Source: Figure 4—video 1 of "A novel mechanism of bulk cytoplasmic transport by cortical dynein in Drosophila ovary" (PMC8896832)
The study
The authors ask how the microtubule motor dynein contributes to transport from nurse cells to the oocyte, cells joined by cytoplasmic bridges called ring canals. They use germline RNAi, live imaging and engineered motors in egg chambers.

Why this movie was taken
It compares three genotypes: control, Dlic-RNAi (knockdown of dynein light intermediate chain), and Dlic-RNAi plus F-Tractin-GFP-Kin14VIb, a minus-end-directed plant kinesin targeted to the actin cortex and designed not to carry fly cargoes. Gray: mitochondria (Mito-MoxMaple3, after global photoconversion). Magenta: GFP-Pav marking ring canals in control and Dlic-RNAi; F-Tractin-GFP-Kin14VIb in the third genotype, where it also labels the cell cortex. Live dissected egg chambers, spinning disk confocal. The file opens with a title card; the genotypes probably follow one after another (not certain). The last frame is a single view with the oocyte labelled, probably the third genotype, clock at 300 sec. Frame interval not stated. Scale bars 20 µm.

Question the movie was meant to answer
How do mitochondria behave in the nurse cells and at the ring canals to the oocyte in each genotype?

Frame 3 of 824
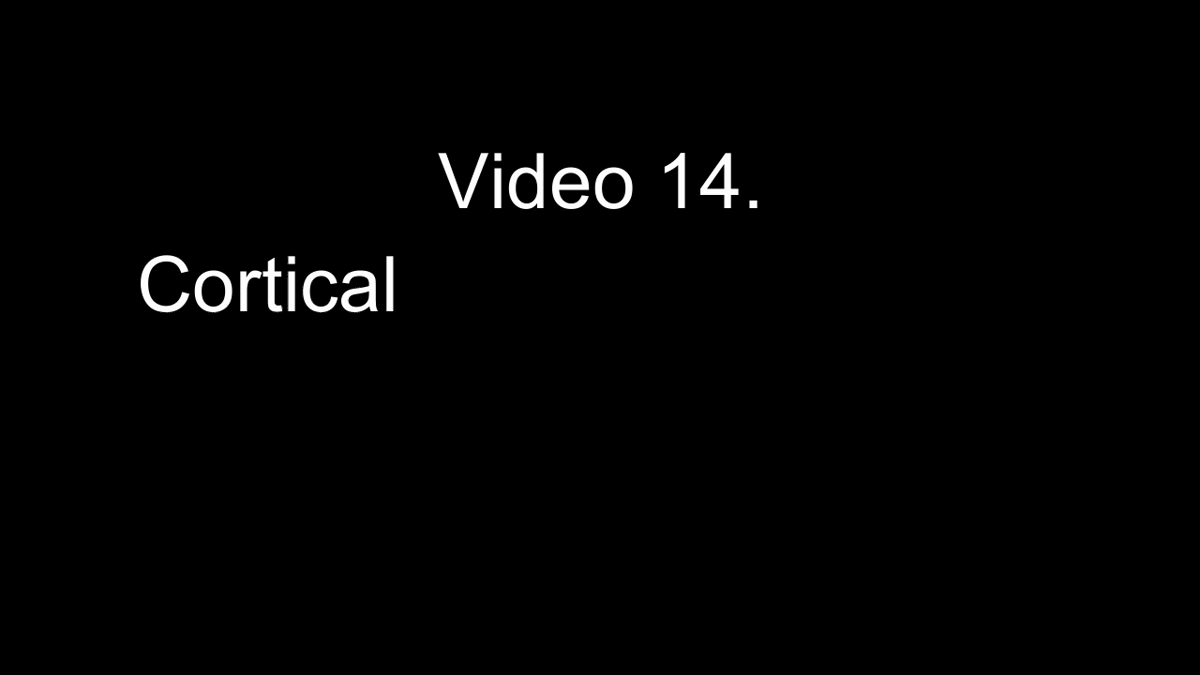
The Drosophila egg chamber supplies its oocyte from sister cells: fifteen nurse cells make cytoplasm, RNA and organelles, and pass them through ring canals, the actin-lined bridges left by incomplete divisions. From other work, dynein, a minus-end-directed microtubule motor, is needed for this supply and for oocyte growth. It could act in two ways. Dynein could bind cargoes through adaptors and walk them along microtubules through the canals. Alternatively, dynein anchored at the cell cortex could slide whole microtubules, which would drag the surrounding cytoplasm and everything in it.

The three genotypes separate these possibilities. Dlic-RNAi removes a subunit that links dynein to adaptors and supports motor function, so both modes should weaken. F-Tractin-GFP-Kin14VIb then puts a minus-end motor back on cortical actin, one designed to push microtubules without carrying fly cargoes. If mitochondria move again, sliding alone would be enough to move them; if they stay put, direct carriage or another dynein function is probably needed. Mito-MoxMaple3 reports mitochondrial movement, and GFP-Pav, a kinesin-6 that stays in ring canals, marks the gates in the first two genotypes.

No cells are visible yet: this frame is a title card with only the word "Cortical" of its title showing, so the state of transport cannot be judged.

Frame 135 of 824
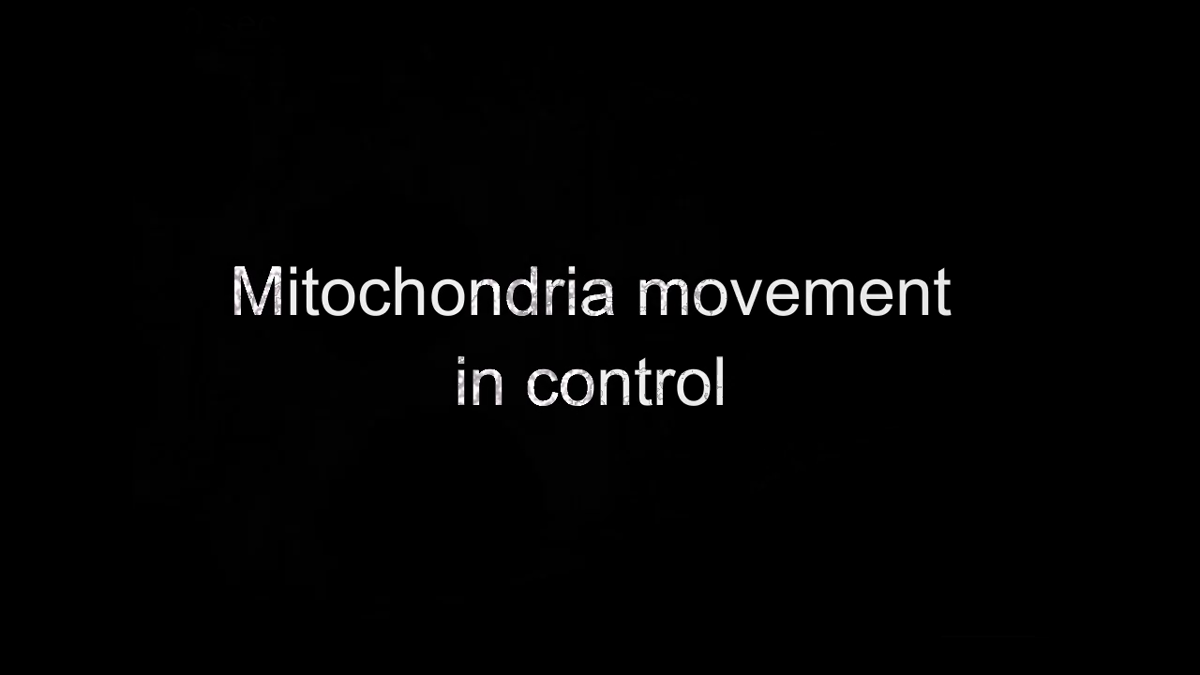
The germline cells still cannot be read, so nothing about mitochondrial transport can be judged yet. The finished title states the authors' conclusion, that cortical kinesin-14 rescues mitochondrial transport to the oocyte. That remains a claim for the coming sequences to test. A second card announces control, so the genotypes do appear to run one after another, starting with the egg chamber whose dynein is intact. Its first image is only just fading in behind the lettering.

This control sets the baseline. If dynein mainly carries mitochondria one by one, neighbours should move independently, with different speeds, pauses and reversals. If the cytoplasm is being dragged by sliding microtubules, nearby mitochondria should travel together in the same direction, including through the GFP-Pav-marked ring canal into the oocyte. Shared motion alone would not prove sliding, since a pressure difference between cells could also push cytoplasm through a canal; sensitivity to dynein loss will help separate these.

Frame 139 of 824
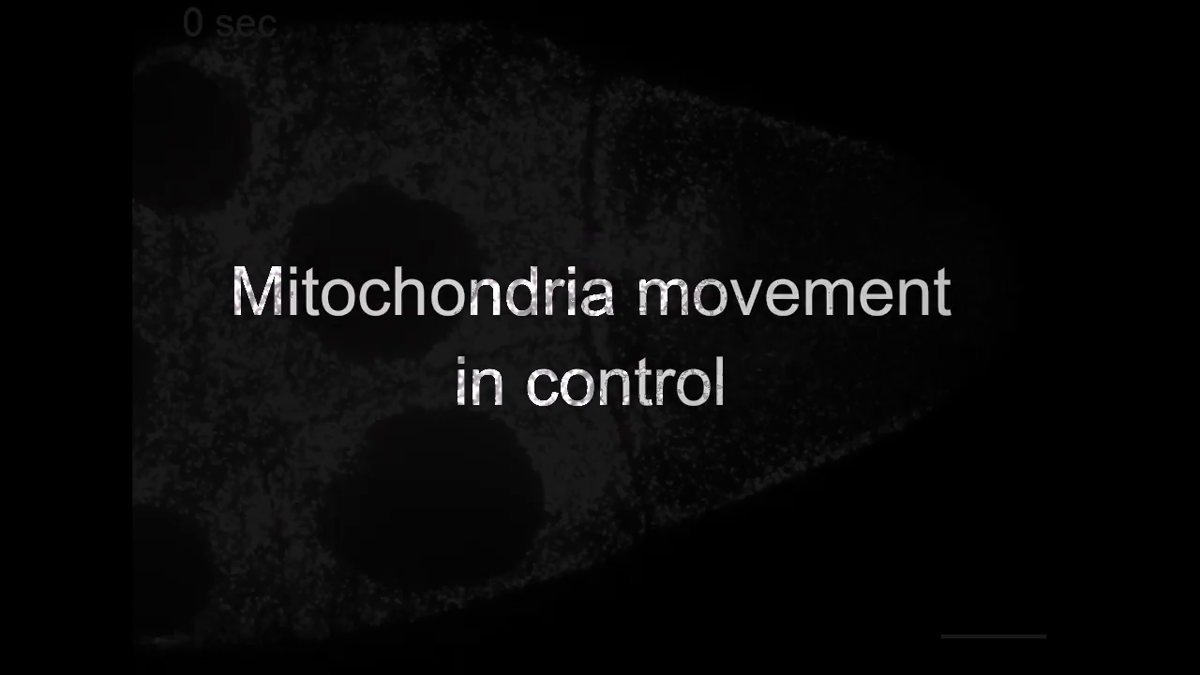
The control egg chamber now shows the supply arrangement before any movement can be followed. Nurse cells packed with mitochondria adjoin a single oocyte that fills the tapering end, separated by a thin mitochondria-free boundary, probably the apposed cell membranes and cortex. The large dark discs are nurse-cell nuclei, which exclude mitochondria. They are roughly 35 to 45 µm across, fitting cells known to copy their DNA repeatedly without dividing, which supports heavy production for the oocyte.

The oocyte already holds mitochondria, more evident at its lateral cortex and next to the nurse cells than in its interior. This could reflect entry from the nurse cells and retention near the cortex, or yolk and optical depth hiding organelles deeper inside, so it is not yet evidence of transport.

The clock reads 0 sec and the brightening is only the image fading in, so no mitochondrion has visibly moved. No GFP-Pav-marked ring canal can be identified yet.

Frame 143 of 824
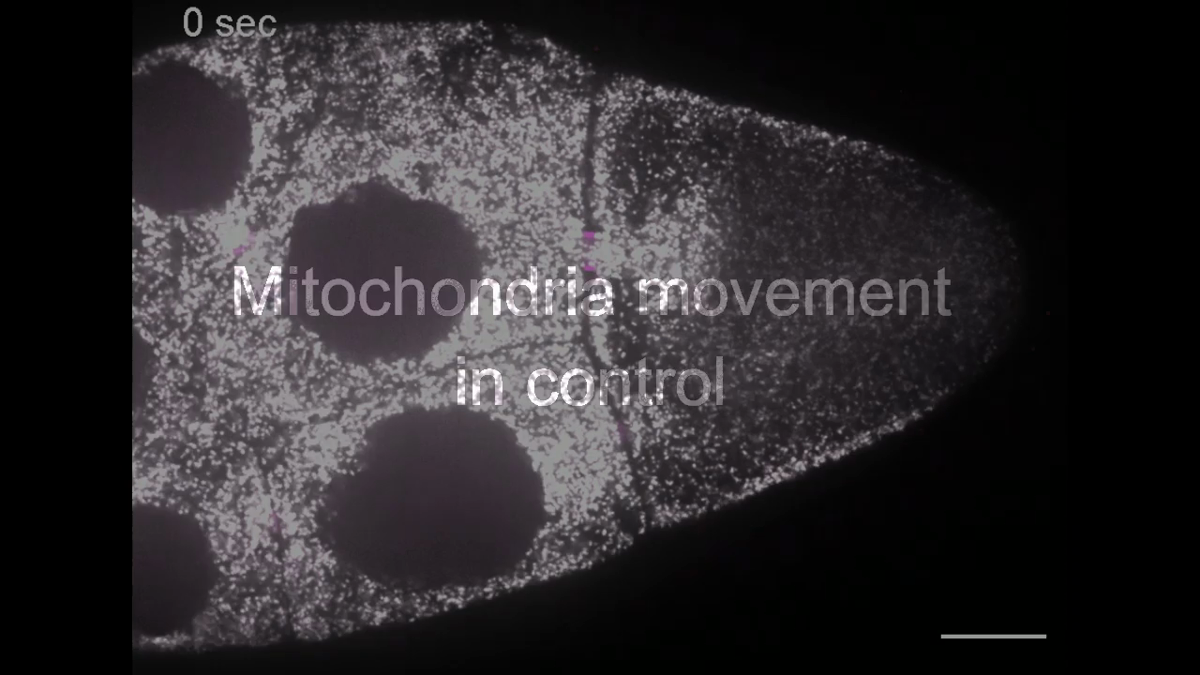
The control egg chamber now reveals an open route into its oocyte: two GFP-Pav patches on the nurse cell-oocyte border, about 6 µm apart, are the cut edges of one ring canal. Mitochondria fill the gap between them, so the canal is wide enough to admit many at once. Fainter GFP-Pav signals deeper among the nurse cells are probably other canals, cut obliquely.

Directly opposite the canal, the oocyte holds a dense plume of mitochondria reaching roughly 25 µm inward, flanked by sparser cytoplasm. This refines the earlier note: the mitochondria next to the nurse cells are concentrated at the canal's mouth. Such a plume is what recent entry would leave, whether by bulk flow or individual carriage, although local retention could also produce it.

The clock still reads 0 sec and the mitochondria keep their positions as the image fades in, so direction and speed of transport remain unknown.

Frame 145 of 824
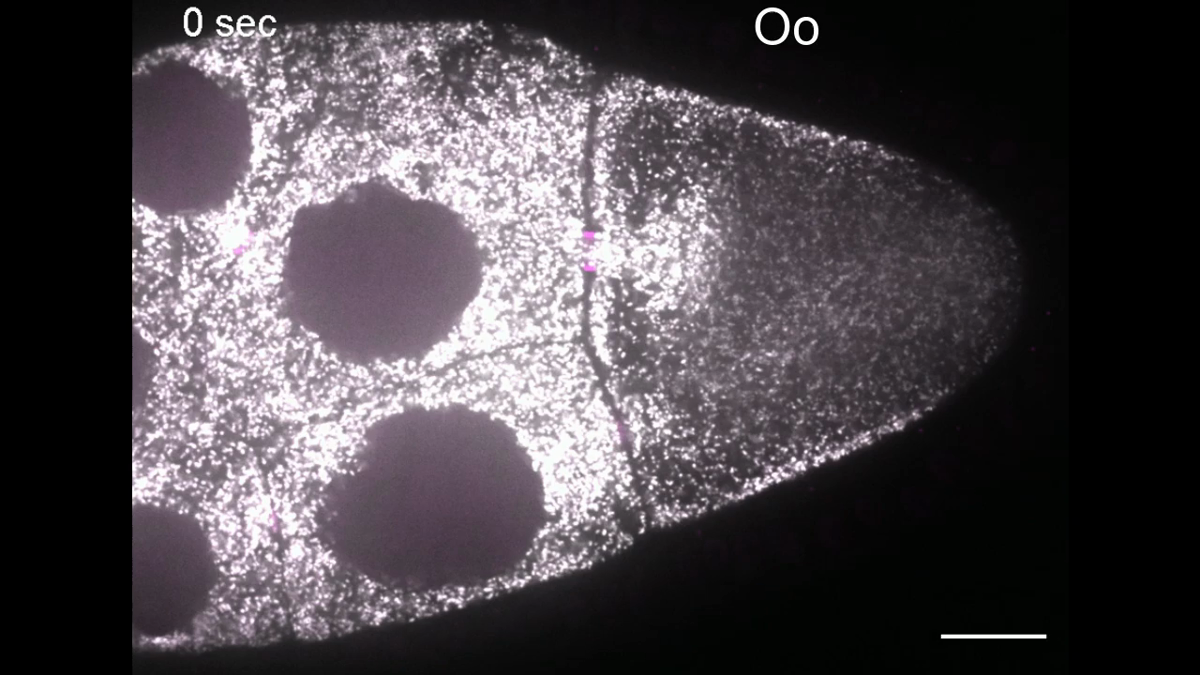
The control egg chamber has not moved on in time: the clock still reads 0 sec and the mitochondria hold their positions. The brightening is the end of the fade-in, so transport still cannot be judged.

The full signal clarifies the starting layout. A thin mitochondria-poor line separates two nurse cells where both abut the labelled oocyte. The upper one opens through the clear GFP-Pav-marked canal. A fainter GFP-Pav patch on the lower one's border is probably a second canal, cut at its edge; in other work, four nurse cells connect directly to the oocyte. No comparable plume lies opposite this patch, perhaps because the plane misses its opening.

Mitochondria also crowd beside a GFP-Pav signal between nurse cells farther from the oocyte. Crowding at canals could reflect organelles converging on them or waiting to pass, but a still image cannot separate these.

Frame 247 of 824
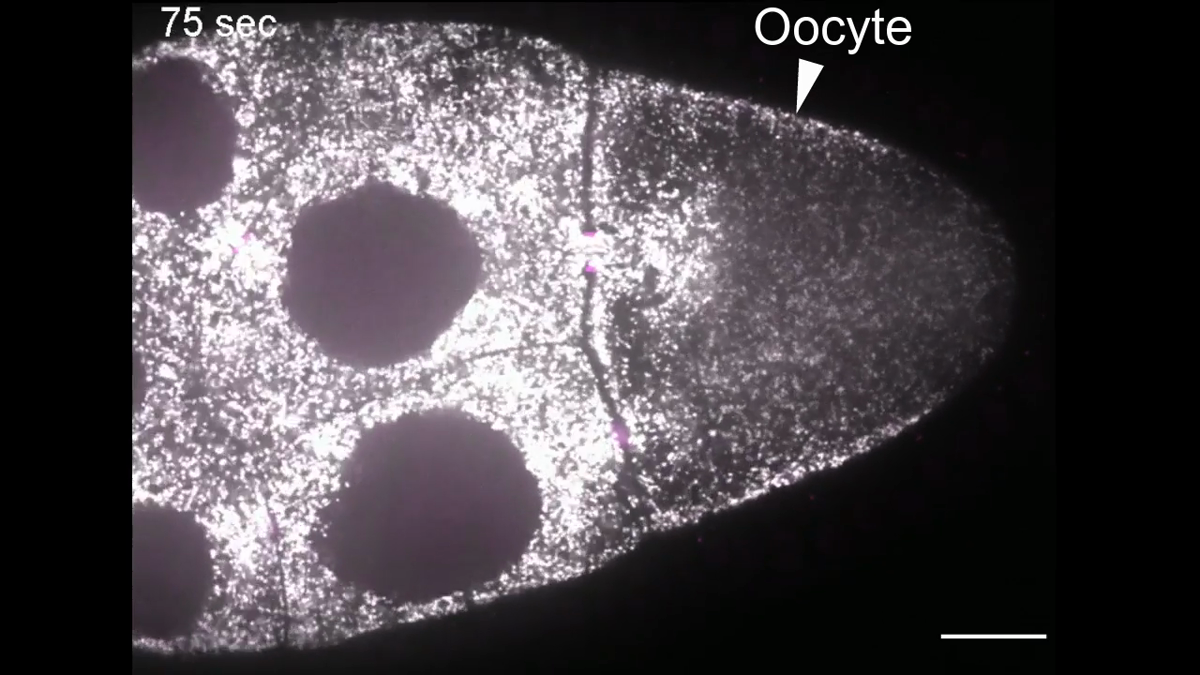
The control egg chamber drives its mitochondria through the ring canal into the oocyte. The clock ran the full 300 sec and restarted, so this 75 sec view is a replay. Nurse-cell mitochondria within about 8 µm funnel toward the GFP-Pav-marked canal at roughly 0.15 µm/s, pass through it at about 0.2 to 0.3 µm/s, and slow to about 0.1 µm/s some 10 µm inside the oocyte as the stream spreads. Neighbours share this motion, and speeding up in the narrow passage is what a dragged fluid would do. Many motors carrying mitochondria along aligned microtubules could look similar, and pressure is another possible drive.

Elsewhere in the nurse cells the mitochondria remix without a shared direction, while cell boundaries hold their places. The nucleus nearest the canal smooths its upper lobes and re-forms them over the run, perhaps because moving cytoplasm or microtubules push on it.

The plume changes texture, with a mitochondria-poor pocket cutting into its edge, but does not grow. Arriving mitochondria are therefore probably dispersed deeper into the oocyte.

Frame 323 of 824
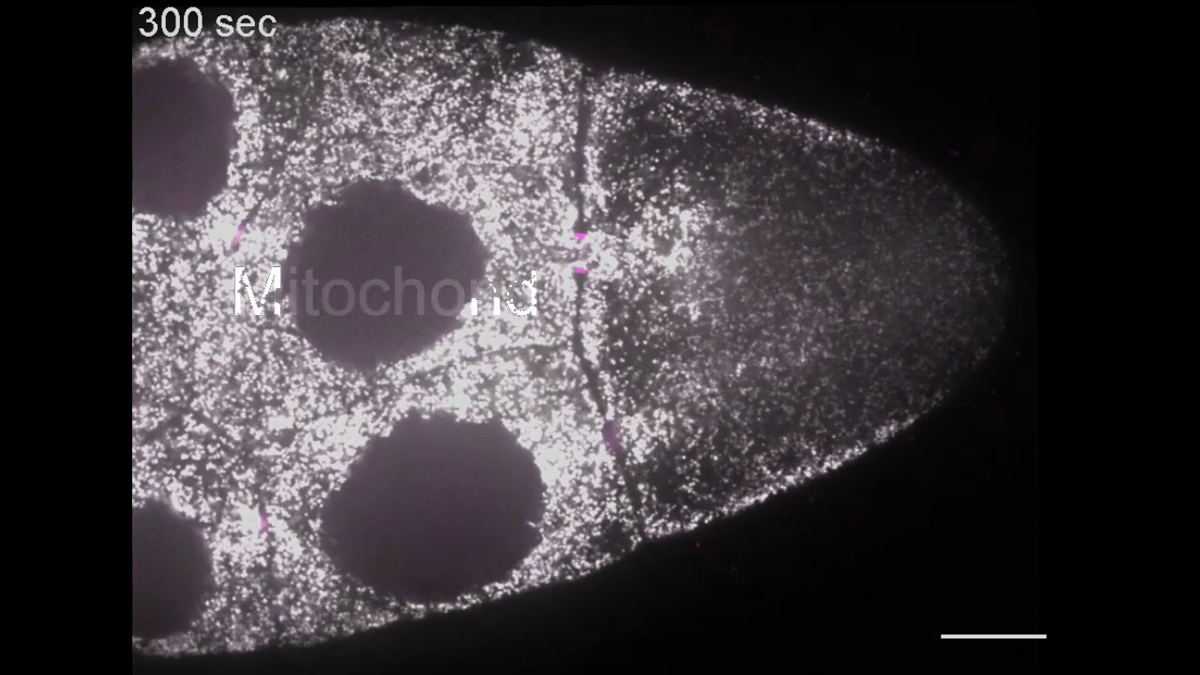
The control egg chamber keeps delivering mitochondria to its oocyte to the end of the 300 sec run. From 75 to 300 sec they move together through the GFP-Pav-marked canal in one direction, nurse cell to oocyte, and fan out beyond it. The plume still reaches about 25 µm inward with no plug on the nurse-cell side, so entry is probably matched by dispersal. A small mitochondrial cluster also builds opposite the fainter second canal around 150 to 215 sec, then thins; entry there is possible, but no direction could be resolved.

The other nurse-cell mitochondria regroup repeatedly within a stable cell layout. The nucleus nearest the canal, smoothest at about 75 to 175 sec, regains notches along its upper edge from about 200 sec. Its outline at the start was just as lobed, so this is a fluctuation rather than progressive crumpling. Moving cytoplasm, pushing microtubules or motors pulling on the envelope could cause it, and a small focal shift could contribute. The final dimming is a fade into the next card, not mitochondrial loss.

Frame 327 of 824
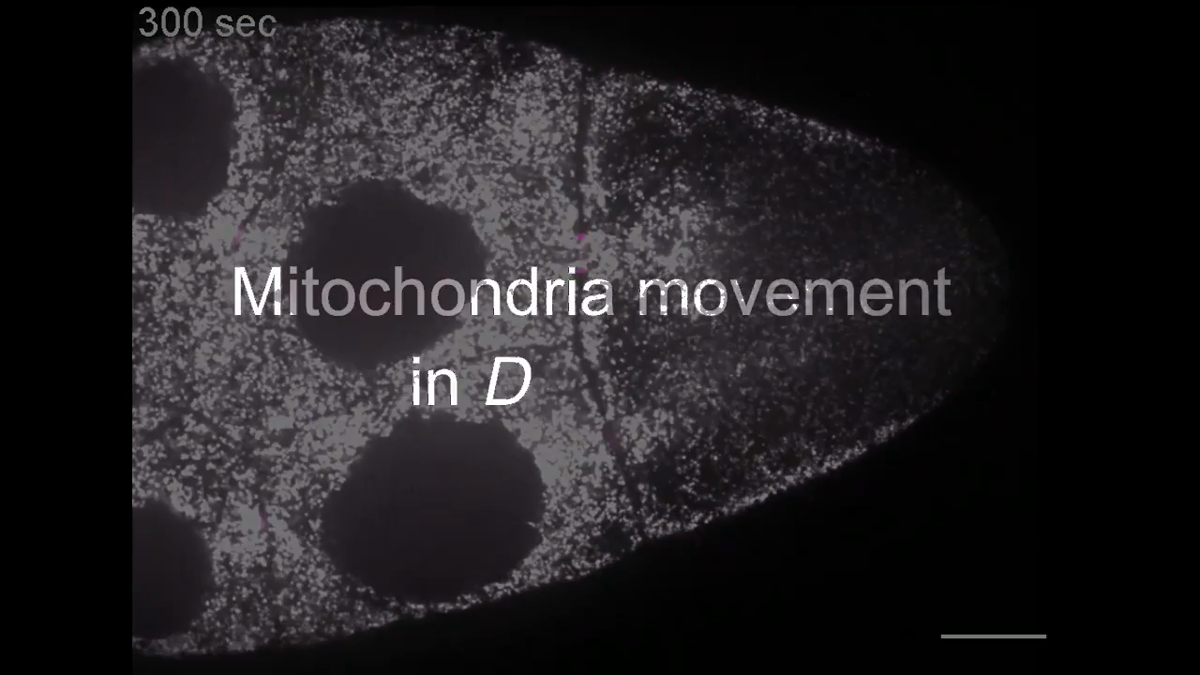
The control egg chamber did not change over this interval: the clock is held at 300 sec, every mitochondrial cluster and the notched nucleus nearest the canal keep their places, and the dimming is a fade. The incoming card reads "Mitochondria movement in D", so the next egg chamber is probably Dlic-RNAi.

That comparison can test what drives the control's stirring. If dynein is the main engine, its loss should quiet the nurse-cell mitochondria, leave the nuclear outlines steadier and stop exchange at the ring canal. If mitochondria keep remixing, other forces, such as kinesin-1 or actomyosin contraction, or residual dynein after incomplete knockdown, would have to be considered. A quiet cell would show that dynein is needed but not how it acts, since Dlic loss should weaken both cargo carriage and microtubule sliding. A smaller oocyte would reflect poor supply over the preceding days, not within the recording.

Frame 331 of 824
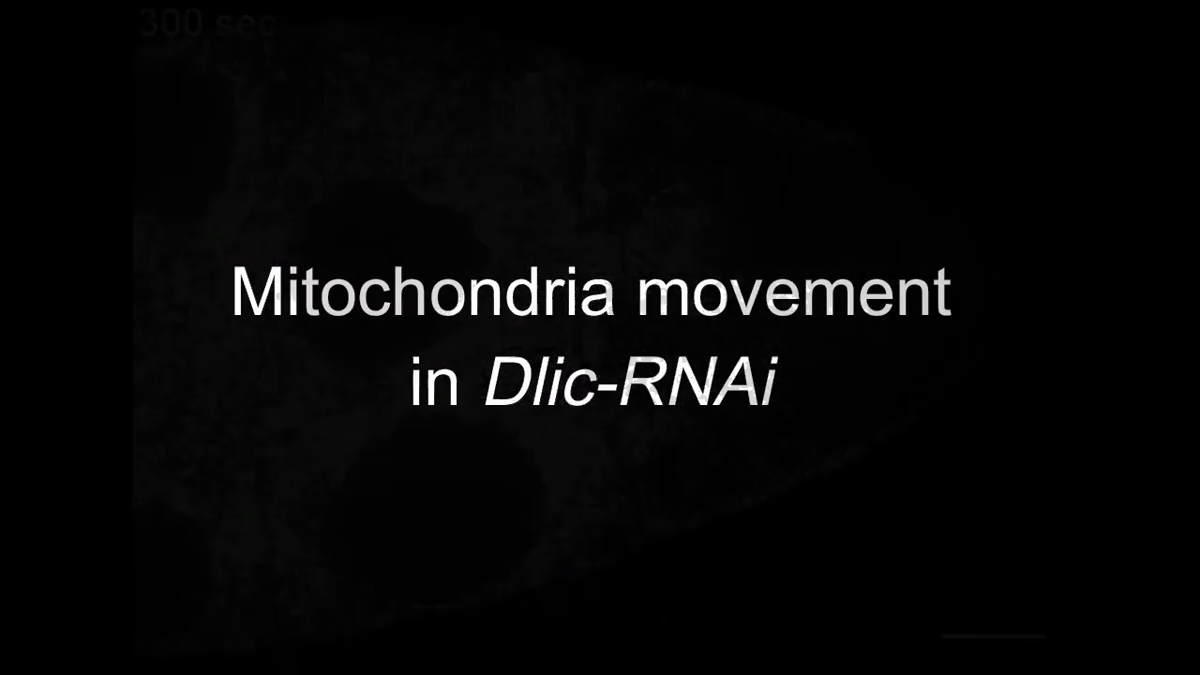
The control egg chamber did nothing new here: its clock stays at 300 sec and the mitochondria hold their positions until the image fades out, so their disappearance is not a loss of organelles. The completed card confirms that the next egg chamber is Dlic-RNAi, as the earlier note guessed.

The timing of dynein loss will shape how that chamber is read. In other work, dynein is needed early in the germline for one of the sixteen sister cells to become the oocyte, so a chamber with a recognisable oocyte probably lost Dlic after that step. Its layout would then reflect a prolonged shortage of dynein, while its mitochondrial motion would show what the remaining motors can do now. An open GFP-Pav-marked canal with still mitochondria around it would point to missing force; a closed or misshapen canal would leave a physical block as an alternative.

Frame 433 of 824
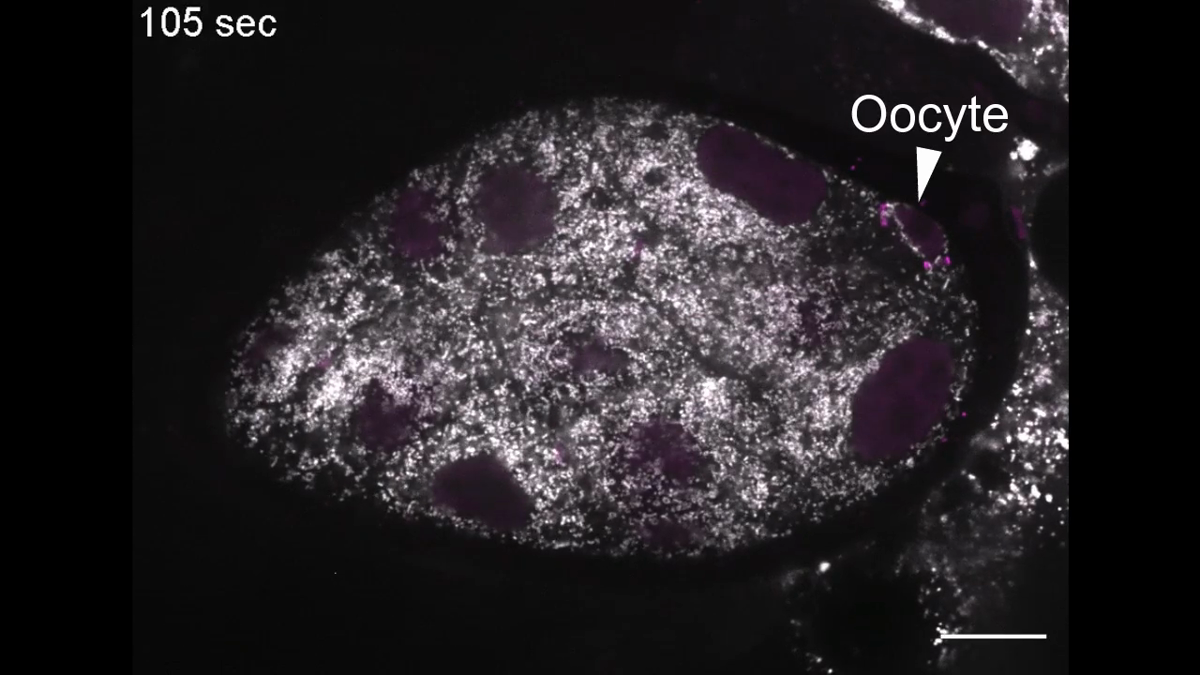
Loss of Dlic has left this egg chamber with its mitochondria locked almost in place. From 0 to 105 sec, not only the bright clusters, mitochondria-poor lines and nuclei but nearly every resolvable mitochondrion keeps its position. The control scrambled its fine mitochondrial pattern within tens of seconds, so most of that stirring probably needs dynein. Even motion from diffusion, other motors or residual dynein is too small to see over this time.

The oocyte is only about 17 µm long and 8 µm wide, much of it occupied by its nucleus, with a thin rim of mitochondria, as expected after days of poor supply. GFP-Pav marks two canals at its border. The lower one's cut edges lie about 4 µm apart, and a rod-shaped mitochondrion sits in the gap without passing, with a few more just outside. The canal thus looks open but idle, with no plume inside and no dense queue behind it. That favours missing force over a physical block, although the control chamber may be older, which could exaggerate the contrast.

